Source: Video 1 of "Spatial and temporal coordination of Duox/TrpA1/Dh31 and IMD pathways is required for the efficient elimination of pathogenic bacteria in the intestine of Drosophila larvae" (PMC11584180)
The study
The authors feed Drosophila melanogaster larvae food mixed with fluorescent bacteria, either pathogenic or harmless, and use the translucency of the living larva to follow the bacteria in the intestine. They also test which host genes affect what happens to the bacteria.

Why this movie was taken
It is part of the basic description, in a control third-instar (L3) larva (control is normally Canton S). The larva was fed for 1 h on yeast mixed with Erwinia carotovora carotovora 15 (Ecc, an opportunistic Gram-negative bacterium) producing GFP, then moved to a glass slide in a wet chamber with no food. Green is fluorescence; strong signal reports GFP bacteria, and the fainter green shows the outline of the body. Single panel, one whole larva, fluorescence macroscope, one image every 5 min for about 12 h; each image appears to be repeated about three times in the file. No clock, scale bar or orientation label is visible in the frames supplied.

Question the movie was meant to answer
Where in the larva are the ingested bacteria, and what happens to their signal and to the larva over time?

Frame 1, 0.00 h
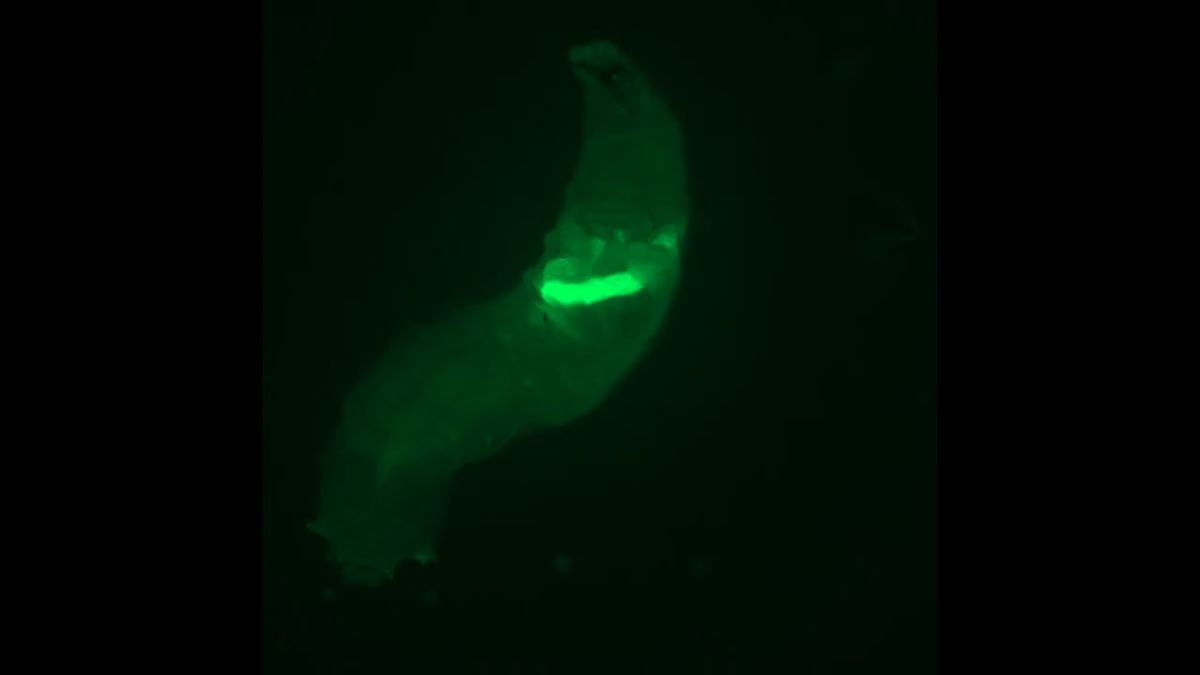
A Drosophila larva's gut is a long, folded tube. Food passes the mouth hooks and foregut, then the proventriculus, where the peritrophic matrix that sleeves the food begins to form. It continues through the anterior midgut, the acidic middle midgut and the posterior midgut to the hindgut. Visceral muscle moves the contents along, while the epithelium digests them and, as known from other work, can release reactive oxygen species and antimicrobial peptides against bacteria. The movie asks whether ingested Ecc passes through, persists, spreads or is destroyed. Without new food, loss of GFP would mean expulsion, death with protein breakdown, or quenching by acid; growth would raise it.

At the start, the larva holds its Ecc in one compact mass in the front half of the body, well behind the dark mouthparts. The mass fills a short gut segment lying across the body, probably anterior midgut. Fainter lobes just ahead may be gastric caeca or neighbouring gut folds, lit by some bacteria or by scattered light. The rear half, down to the tail projections, carries only faint body signal. After an hour of feeding, this suggests the bacteria are being held anteriorly, but one frame cannot separate retention from slow transit or earlier clearance farther back.

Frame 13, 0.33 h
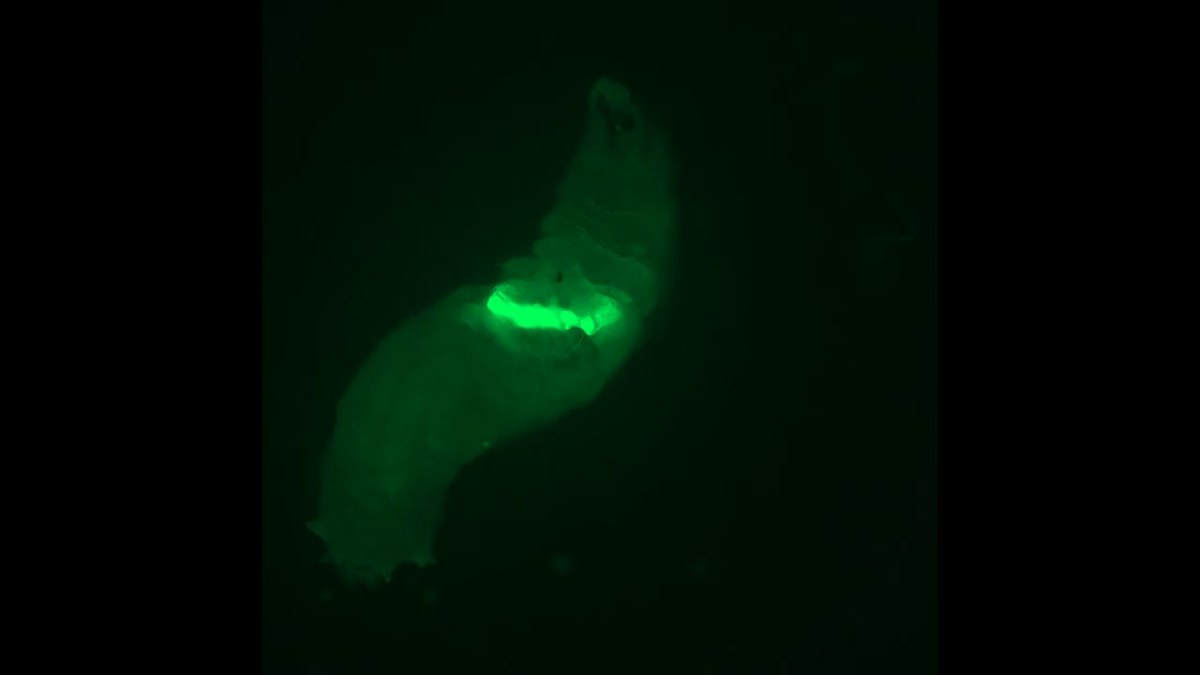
The larva is keeping its Ecc in the same anterior gut region while muscles keep working around it. Its tail stays in place as the head draws back and the front half shortens, so the body wall is contracting in a living animal. The loaded gut loop shifts backward and tilts with this movement. By 0.33 h a narrow notch pinches the mass near one end, and signal in the adjoining gut beside it has strengthened, making the filled stretch somewhat longer. Visceral muscle is probably squeezing and mixing the contents, with some bacteria shifting locally, though changing fold orientation could also bring this stretch into view.

The total bright signal rises by about a fifth in the first 15 to 20 min. The mass spreading out or settling nearer the surface could do this; 20 min without food leaves little time for growth. Its core is saturated, so survival or death inside it cannot yet be read.

No bright plug has moved into the rear half. In a gut transporting freely, I would expect some rearward spread, so this modestly strengthens the case for retention, but 20 min is short.

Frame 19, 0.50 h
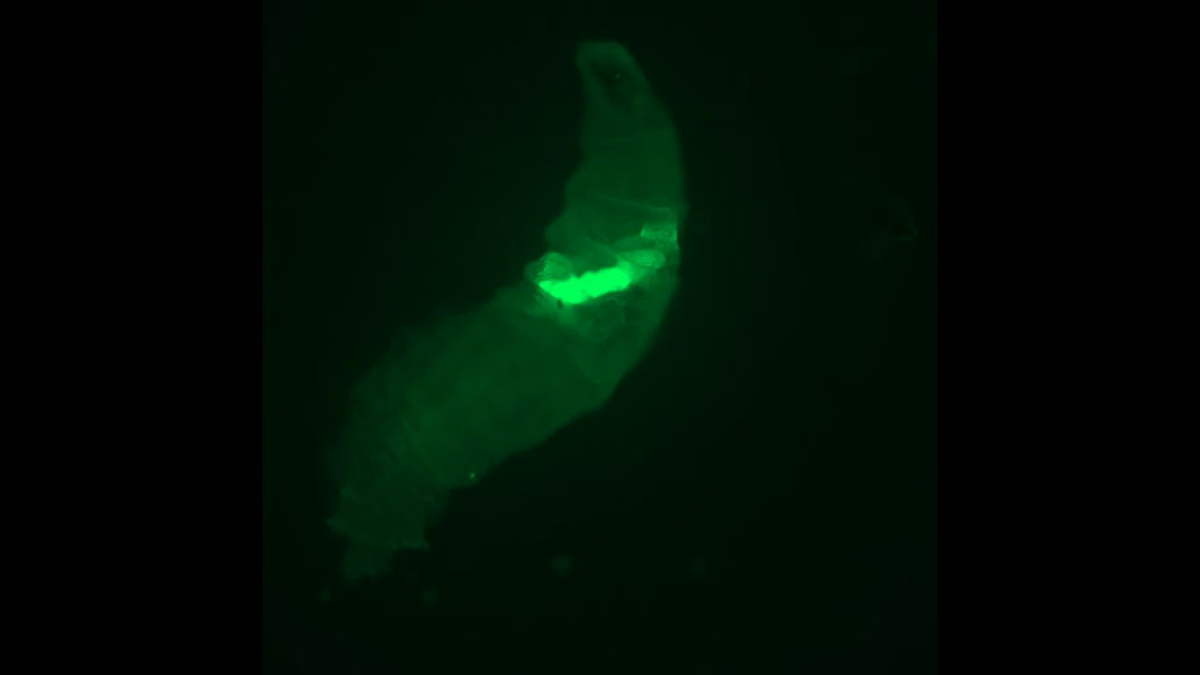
The larva is moving its whole anterior gut with its body while the Ecc stay together in one segment. Its head stretches forward and its rear segments narrow and draw in, as body-wall muscles lengthen one end and tighten the other. The loaded loop rides forward and reverses its tilt. A dark speck that lay just ahead of the mass crosses its edge and ends up behind it; if the speck sits on the cuticle, the gut is sliding beneath the body wall, as a loosely tethered tube in hemolymph can.

The notch and the extended filled stretch seen at 0.33 h are gone, and the mass is now shorter and thicker. They were therefore a passing squeeze or a change in fold angle, not lasting spread of bacteria. Flanking lobes and a sharp-edged patch at the body wall brighten, but probably as tissue or cuticle folds catching scattered GFP light. Still no bright plug lies farther back, so vigorous movement has not visibly pushed bacteria toward the posterior midgut.

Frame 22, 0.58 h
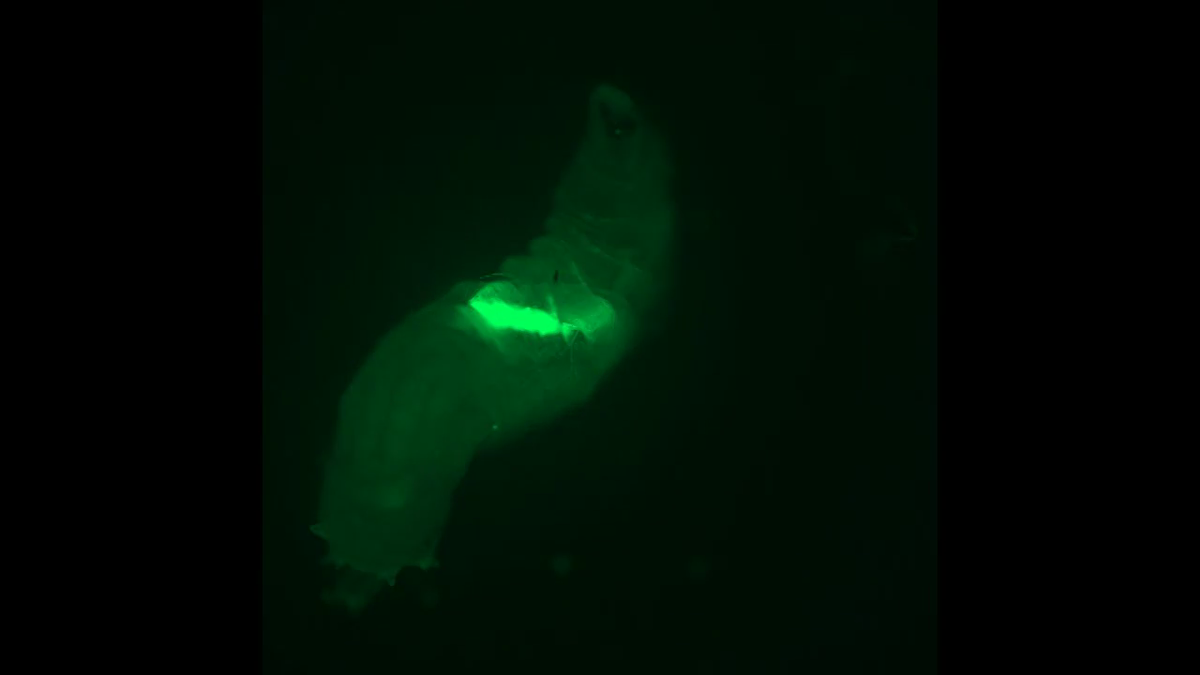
The larva is contracting its front half, and the anterior gut slides backward inside the body wall with its Ecc still together. The head draws back and folds crowd together ahead of the mass. The dark speck and a bright point on the flank, both probably on the cuticle, shift forward while the loaded loop moves rearward and tilts the other way. The speck is now ahead of the mass again, so its earlier crossing was reversible, as expected of a gut moving back and forth in hemolymph, though body rolling may contribute.

The sharp patch at the body wall has gone, supporting scattered light over lasting bacterial spread. Fine straight lines near one end of the mass are probably air-filled tracheae catching its glow.

The mass keeps about the same length. A very faint, diffuse patch now shows near the tail, but it is too weak to call bacteria; autofluorescence or a changed body angle could explain it. Retention still fits best.

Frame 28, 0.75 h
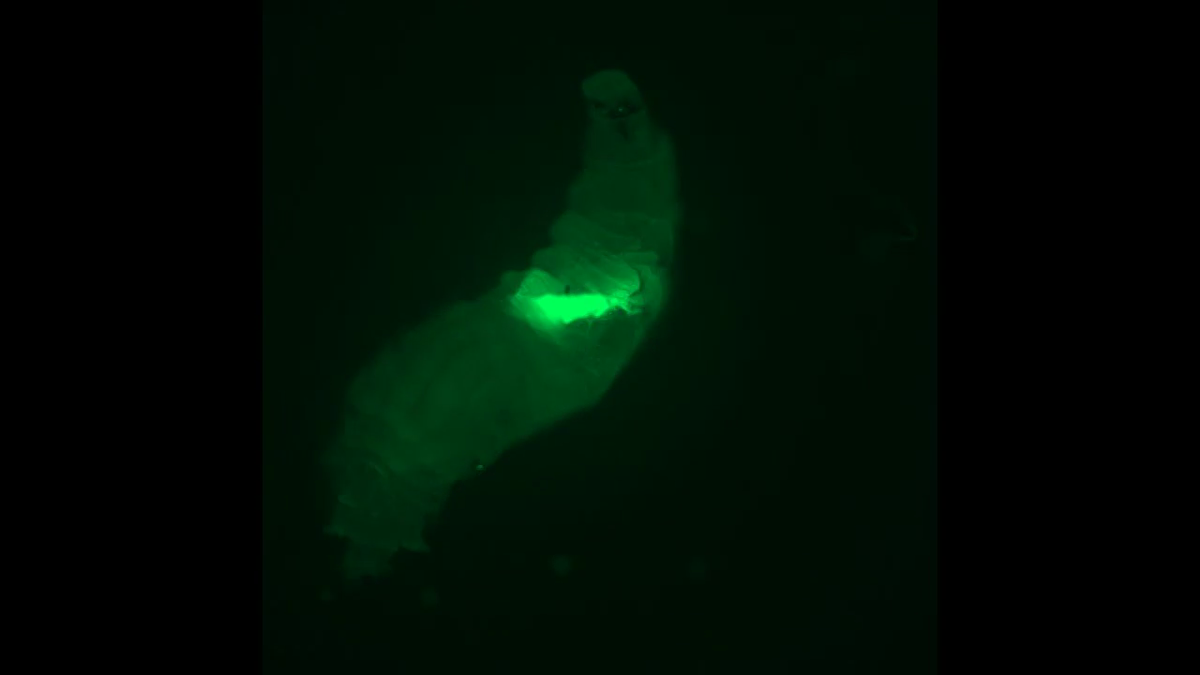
The gut keeps its Ecc load in place while the outline of the load changes within minutes. At 0.67 h the mass is longer and looks divided by two narrow gaps into three bead-like parts; by 0.75 h it is one shorter, continuous mass again. Rings of circular visceral muscle contracting and relaxing could do this, mixing bacteria within the segment. A fine straight line, probably a trachea or cuticle fold, already met the mass at its notch at 0.58 h, so something crossing the glow, or a turning gut fold, explains the gaps about as well. Images 5 min apart cannot follow a peristaltic wave lasting seconds.

Body-wall muscles stay active: the head extends, the tail end narrows, and the loaded loop rides forward while the bright flank point shifts rearward, again consistent with the gut sliding beneath the cuticle or the body rolling.

The faint patch near the tail is gone by 0.67 h, so it gives no support for bacteria reaching the posterior gut. Body movement without visible onward transport favours retention, but does not identify what blocks passage.

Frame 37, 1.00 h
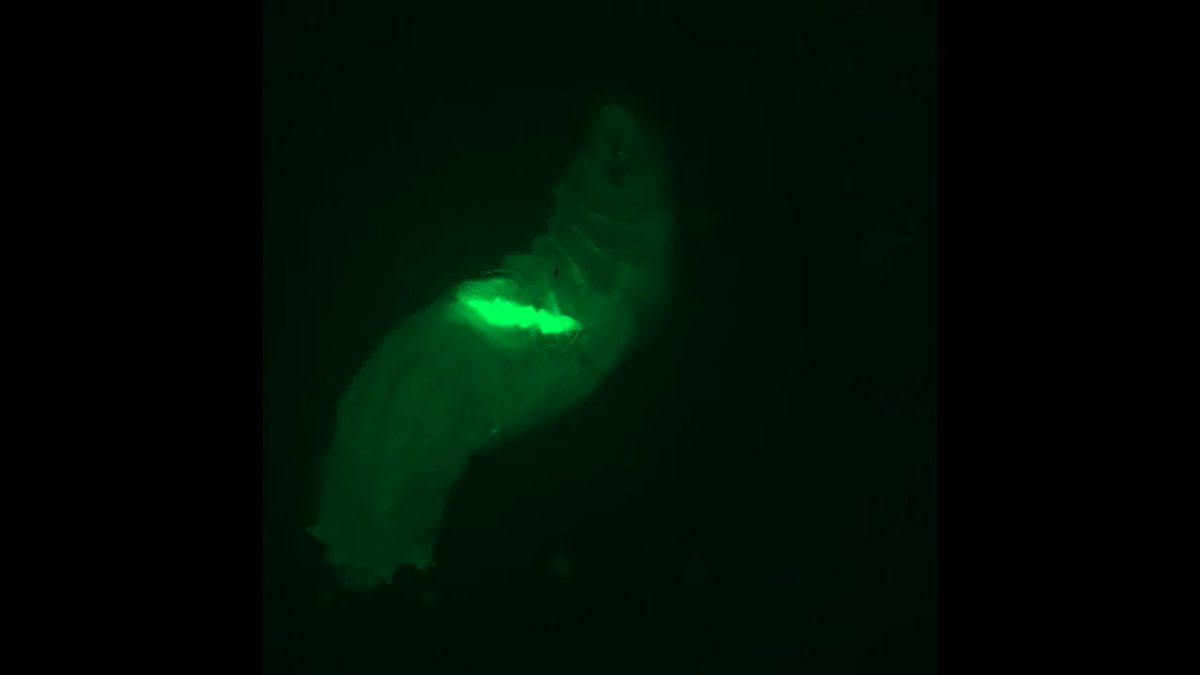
The larva still holds its Ecc in one anterior gut segment while its body changes shape around it. As the head draws back and the front half shortens and folds, the rear segments, narrow at 0.75 h, fill out. This is how a soft hydrostatic body works: muscle contraction at one end probably pushes hemolymph toward the other. The loaded loop swings toward one flank and tilts again.

The bacterial mass lengthens by 0.83 h and remains extended, with an indentation toward its narrower end in successive images. At 1.00 h a fine line, probably a trachea or cuticle fold, meets the mass near this notch. Because the indentation persists for several images instead of coming and going, a crossing structure or gut fold explains it better than a muscular squeeze.

With the rear broadened, the faint midline patch near the tail shows again at 0.92 h. It is far dimmer than the mass and comes and goes with posture, so it is probably posterior gut or its contents coming into view. No bright plug appears there. After an hour without food this further favours retention, while the near-saturated signal still says little about bacterial survival.

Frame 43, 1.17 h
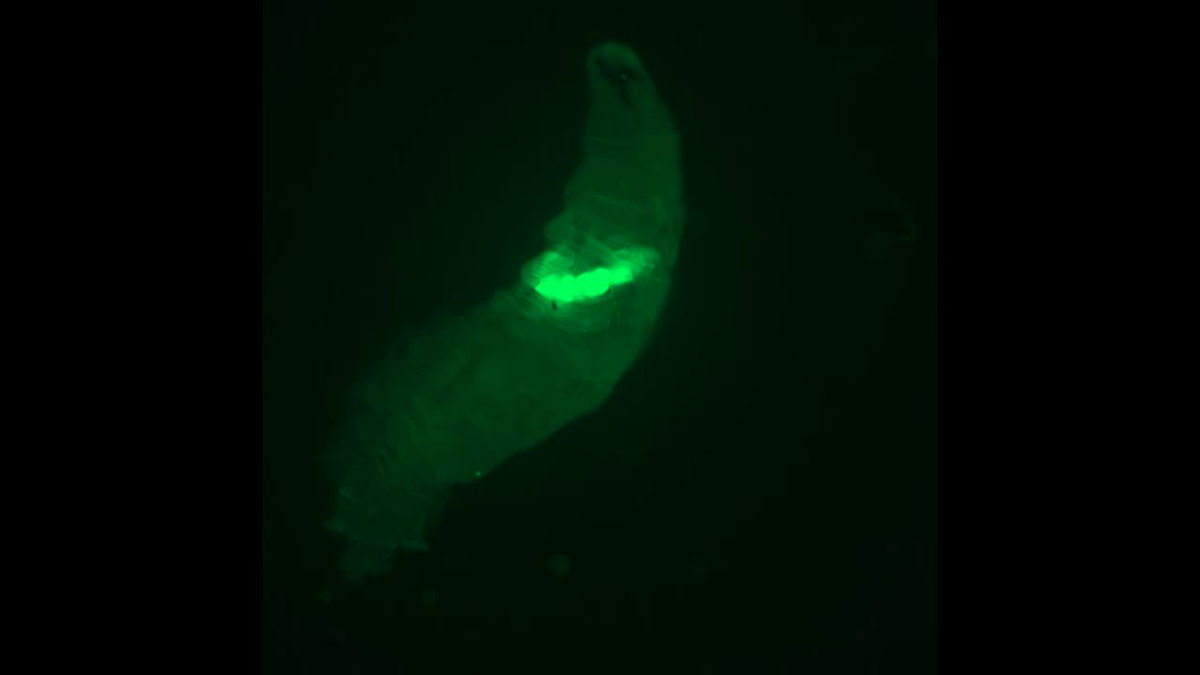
The larva is lengthening again, and its anterior gut rides forward with the Ecc still together. The head pushes out, the folds ahead of the mass open and the tail segments narrow, probably as body-wall contraction drives hemolymph forward. The loaded loop reverses its tilt and passes beneath the dark cuticular speck, which ends up behind it.

At 1.08 h a thin, straight, dark line cuts the mass in two, in line with a fold ahead of it, and the smaller piece has angular edges. By 1.17 h the mass is continuous, with a lobed outline. A muscular squeeze should taper the contents, so this split is more likely a cuticle fold or trachea crossing the glow, which further weakens my peristalsis reading. The lobes may still reflect gut folds or mild constriction.

Dimmer lobes now flank both ends of the mass, either caeca or folds holding some bacteria, or tissue scattering light. No bright plug appears farther back or leaves the tail, so retention still fits best.

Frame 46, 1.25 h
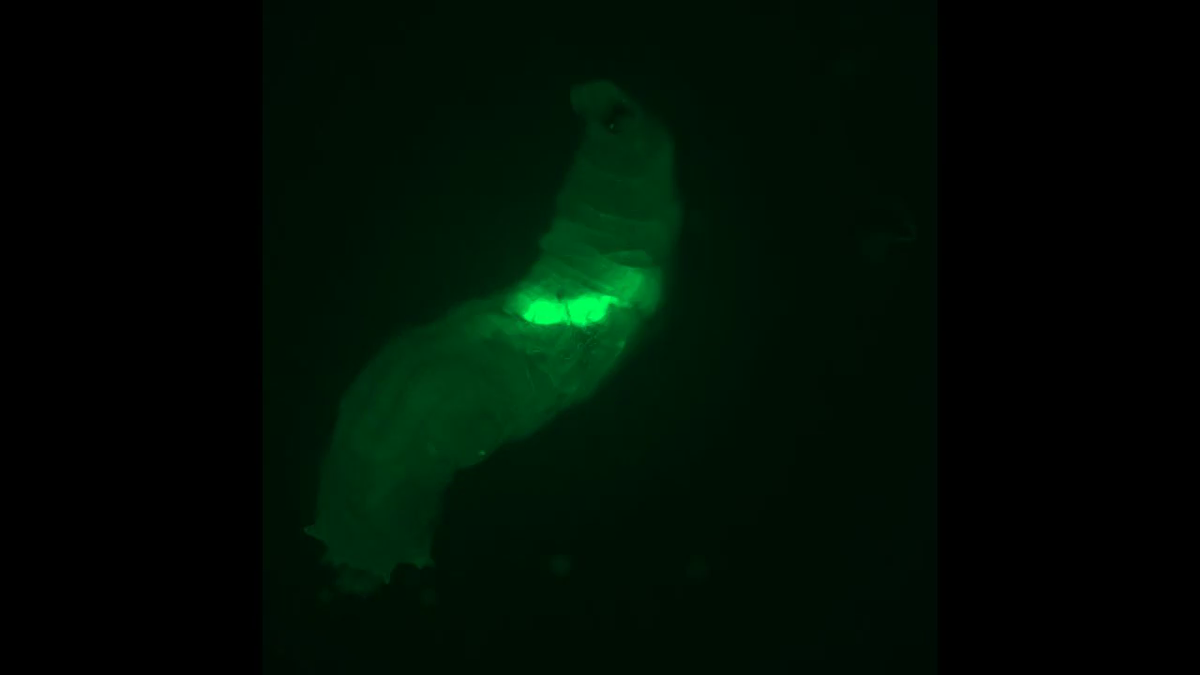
The larva has contracted its front half again, and its Ecc-filled gut loop slides back without releasing the load. The head retracts and bends, folds deepen ahead of the mass, and the rear segments fill out as far as the tail projections, consistent with hemolymph being pushed backward. The loop lies more squarely across the body, and the dark speck is ahead of it once more, so gut and body wall are still shifting reversibly past each other.

The mass is shorter and now forms two rounded parts separated by a thin dark line. The line lies close to a fine dark network just behind the mass, so a trachea or cuticle crease crossing the glow probably explains it, although the rounded parts leave room for a mild constriction too. One flanking lobe has become a straight-edged patch against the folds, which fits folded tissue catching scattered light better than bacteria spreading into it.

The broadened rear still shows no bright plug, so retention remains the best reading.

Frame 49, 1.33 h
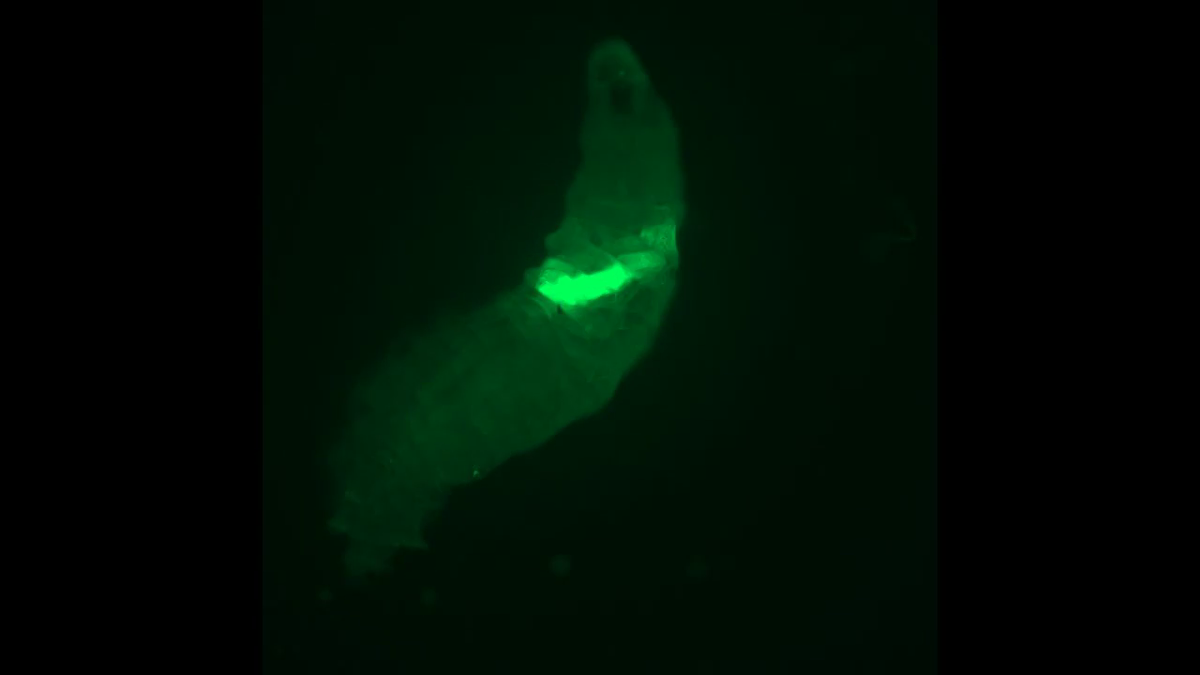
The larva is stretching forward again, and its Ecc-filled gut loop is drawn toward the head as one unit. The head straightens and extends, the folds ahead of the mass open and the tail segments draw in. The dark speck is behind the mass again. It has now lain behind at each extension I compared (0.50, 1.17 and 1.33 h) and ahead at the contractions, so the gut's sliding is tied to body posture. The foregut is anchored at the mouth, so an extending head probably tows the midgut forward beneath the cuticle.

The two rounded parts have become one continuous, longer mass, and the dark network behind it has faded from view. Their joint disappearance favours an overlying trachea or crease over a true division of the contents. A smooth lobe extending from one end could be a caecum or gut fold, while the textured, straight-edged patch at the body wall looks more like cuticle catching scattered light.

No bright plug appears in the posterior gut, so retention holds.

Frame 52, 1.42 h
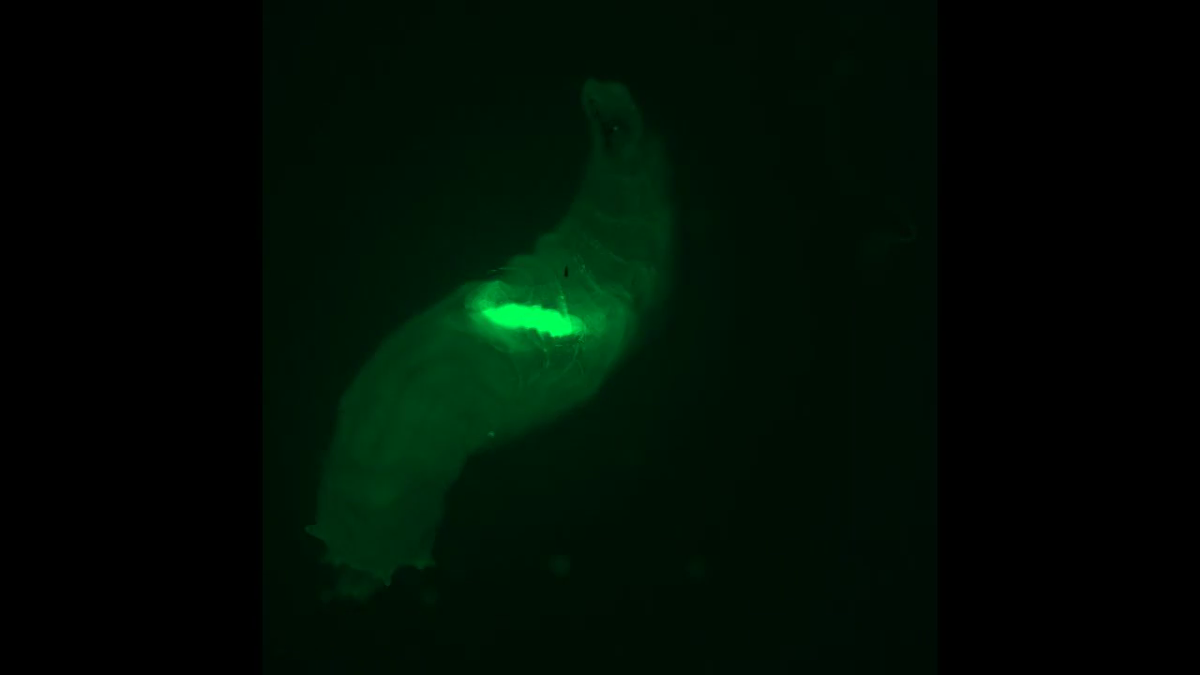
The larva has contracted its front half again, and its Ecc-filled gut loop slides back with the load intact. The head retracts and curves, and the rear fills out to the tail projections, probably with displaced hemolymph. The loop tilts the other way and the dark speck lies ahead of it, as the posture-linked sliding predicted.

The mass is now continuous, with small, fairly regular scallops along its edges. Circular visceral muscle or a pleated gut wall could shape the contents this way, though crossing tracheae could also nick the outline. Fine lines behind the mass branch, which strengthens their identification as tracheae scattering its glow.

The smooth lobe and textured body-wall patch seen on one flank at 1.33 h are gone, so neither marked lasting spread. A dimmer rounded lobe persists at the opposite end, possibly a caecum or neighbouring fold with a few bacteria. The broadened rear shows no bright plug, so retention still fits best.

